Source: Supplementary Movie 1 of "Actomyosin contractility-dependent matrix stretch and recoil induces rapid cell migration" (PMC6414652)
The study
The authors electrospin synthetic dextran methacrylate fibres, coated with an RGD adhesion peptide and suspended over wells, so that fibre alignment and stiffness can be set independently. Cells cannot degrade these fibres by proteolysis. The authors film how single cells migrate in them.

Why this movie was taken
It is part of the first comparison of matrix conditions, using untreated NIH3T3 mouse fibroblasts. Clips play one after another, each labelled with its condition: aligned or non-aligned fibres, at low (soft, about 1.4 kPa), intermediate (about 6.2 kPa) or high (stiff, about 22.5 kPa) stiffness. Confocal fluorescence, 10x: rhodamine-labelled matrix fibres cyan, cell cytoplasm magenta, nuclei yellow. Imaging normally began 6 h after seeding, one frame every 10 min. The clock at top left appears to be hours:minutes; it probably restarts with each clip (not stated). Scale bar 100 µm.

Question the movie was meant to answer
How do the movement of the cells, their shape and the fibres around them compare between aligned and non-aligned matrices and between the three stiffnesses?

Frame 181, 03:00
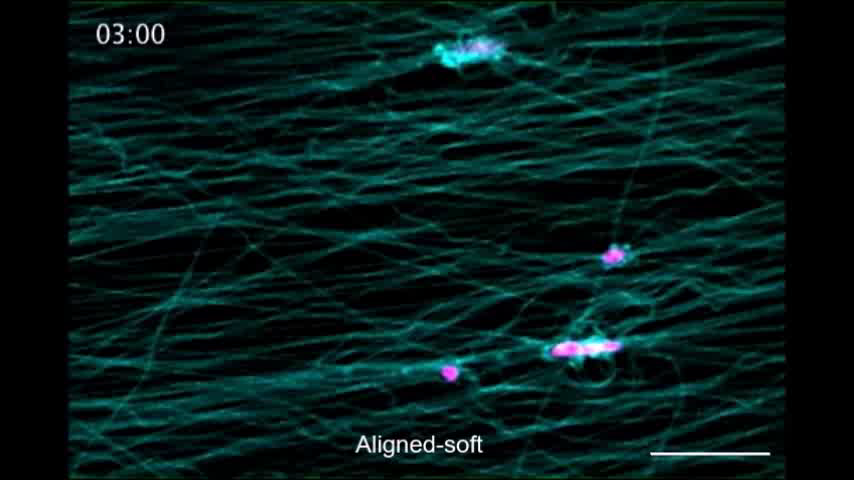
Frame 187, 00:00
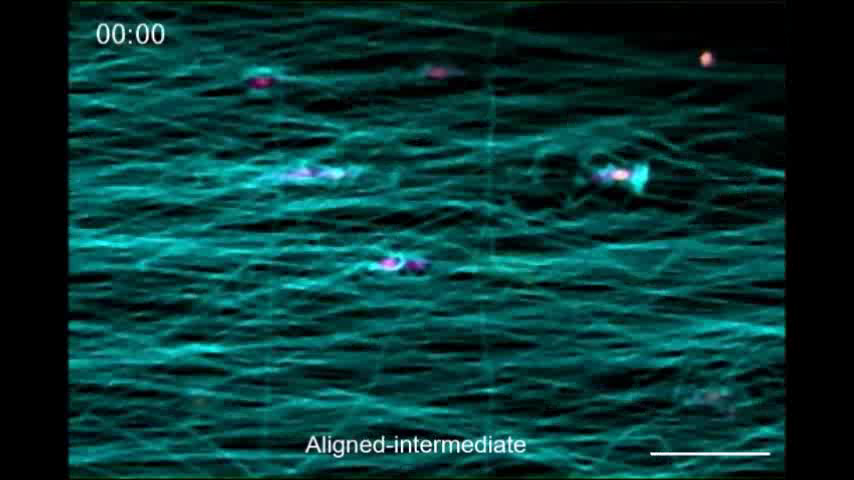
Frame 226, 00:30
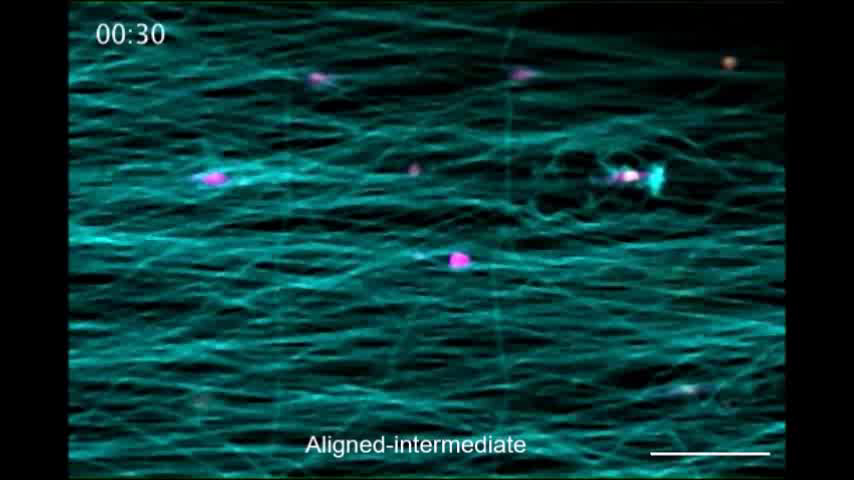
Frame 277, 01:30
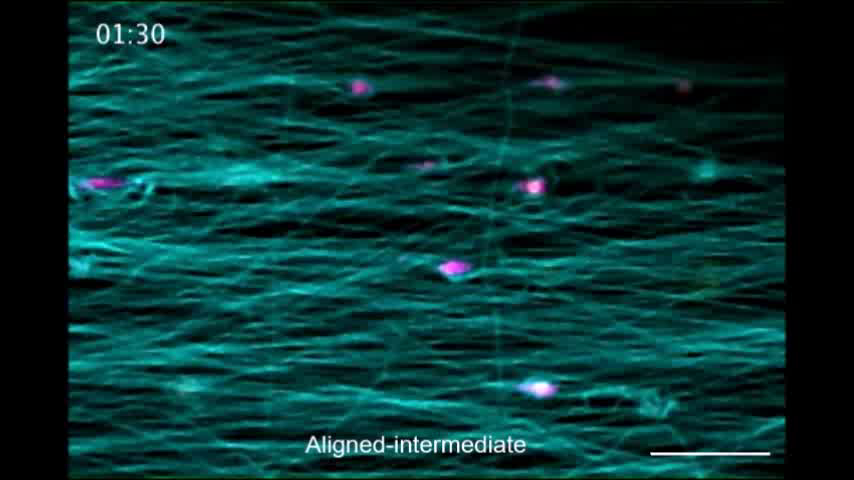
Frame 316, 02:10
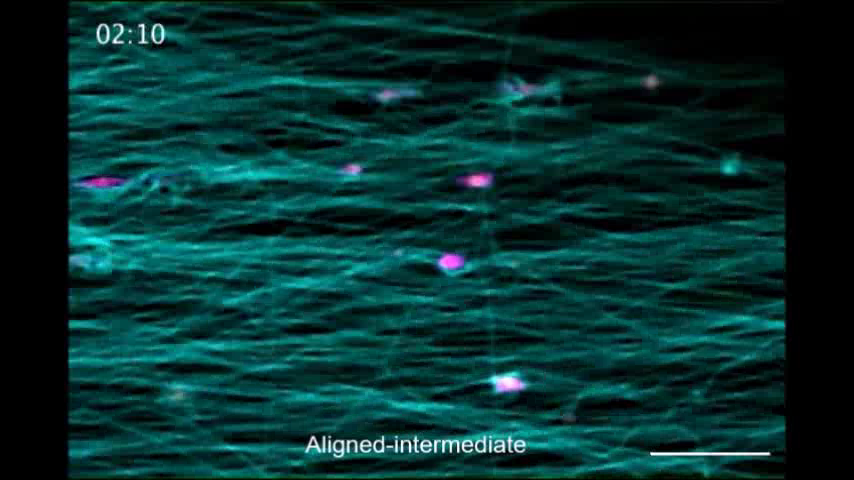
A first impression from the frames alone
Cell and its fibre clump spring apart: stored matrix strain propels the fibroblast. Seen: after more than an hour of slow stretching away from its clump, the cell jumps about 65 µm in one 10 min step and becomes compact. The clump disperses, its remnant moves about 40 µm the opposite way, and straight fibres refill the cleared gap. Inference: myosin loads elastic fibres, one anchorage fails, and matrix recoil adds to the cell's own contraction. The opposed motion of cell and fibre is more specific than ordinary tail retraction, where the front should hardly move. No comparable leap with fibre recoil is seen in either stiff clip.

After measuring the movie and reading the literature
Fibroblast slingshots as stretched fibres recoil
A fibroblast pulling on deformable elastic fibres leaps about 63 µm in one 10-minute step while the fibre clump at its rear moves about 38 µm the other way; this is the 'slingshot migration' that the source paper itself discovered, named and measured.

The tests that would prove stored fibre strain in this cell (beads, sub-minute imaging, an inhibitor, laser cutting) cannot be run on this clip. What follows separates what is seen from what is borrowed from other cells.

Seen: a fibroblast on aligned fibres of intermediate stiffness sits beside a dense clump. In one 10-minute step its centroid and nucleus move 63 µm left, its front 55 µm and rear 75 µm, and it becomes compact. The clump moves about 38 µm right and turns dimmer and broader; the fibre loops vanish. Drift is 1-2 px and neighbours stay in place. This full event is measured in 1 cell. A second cell in the clip leaps about 98 µm by eye.

Two details of the first description are weaker. Stretching is not steady: cell and clump first move together, and most lengthening comes late. Gap refilling is clear only beyond the old clump.

Inferred: stretched fibres release their strain when the rear attachment fails. All 5 other movies opened contain at least one leap. Movie 5 repeats the scene closely: the clump at the tail moves 25 µm rearward as the cell goes forward. Movie 3 shows the cell body moving about 20 µm within one second. In Movie 4 the front moves 47 µm with the cell. No leap is seen in sampled frames of 2 stiff clips or the blebbistatin clip, and the paper plots zero for both conditions.

Against or unclear: fibre flow in the main clip does not isolate the recoil; patch matching in Movie 4 is too weak, with the front shift in the wrong direction; flow in Movie 3 missed even the visible jump. The fibre-recoil claim thus leans on discrete clumps in 2 movies and on the paper's bead data. Cell shortening probably contributes, and its share is unmeasured.

Nothing here is new. The source paper is named for this behaviour, reports recoil distances of 58.7 ± 21.3 µm, describes forward and rearward bead motion, tests myosin and discusses tail retraction. Supplementary Fig 5a shows almost the same scene.

The verdict is a confirmed rediscovery of the paper's central result, of low interest as a new finding.

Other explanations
1. Tail retraction / retraction-induced protrusion with passive fibres (about 5% as sole cause). For: the cell shortens; rear moves 75 µm. Against: the front moves 55 µm and the clump moves the other way. A reviewer raised it; the authors say matrix tension adds to cell tension. A mixture is likely and its shares are unmeasured.
2. Fast crawling within 10 min (about 1%). Against, in other cells: 45.2 µm/s reported; Movie 3 jump within 1 s. Not excluded by timing in this cell.
3. Artefact: splice, drift, focus or swapped identity (about 1%). Against: neighbours stay in place, drift 1-2 px, clock steps normally.

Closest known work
PMC6414652 (opened; the source) is the nearest: same event, conditions, distance, opposed fibre motion and mechanism. Left as new: nothing beyond one more example.
PMC8242362 (opened by keyword): same laboratory, fibre alignment and strand breakage; no passage returned on slingshot or matrix recoil.
Chen 1981 J Cell Biol (not opened; known): tail rupture on rigid glass, no matrix recoil.
PMC6481732 and PMC4799373 (abstract openings only): related settings.

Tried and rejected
Fibre flow at the event: not separable from other steps. Movie 3 flow: missed the visible 20 µm jump (maximum 2.1 µm), so uninformative. Movie 4 bead and patch matching: bead nearest-neighbour distance rises from 2.2 to 6.4 µm at the jump, but the control match is already poor (28% within 1.5 µm) and patch shifts are weak, with the ahead one in the wrong direction. Automatic leap counts: mismatches. Movie 8 brightness-change score: does not separate drift and exposure from leaps. Clump tracking failed at frames 187-197 and 267-273, so its pre-jump position comes from frame 257 and the kymograph. Movie 5 cell segmentation split the body, so only the clump figure is used and front advance is by eye.

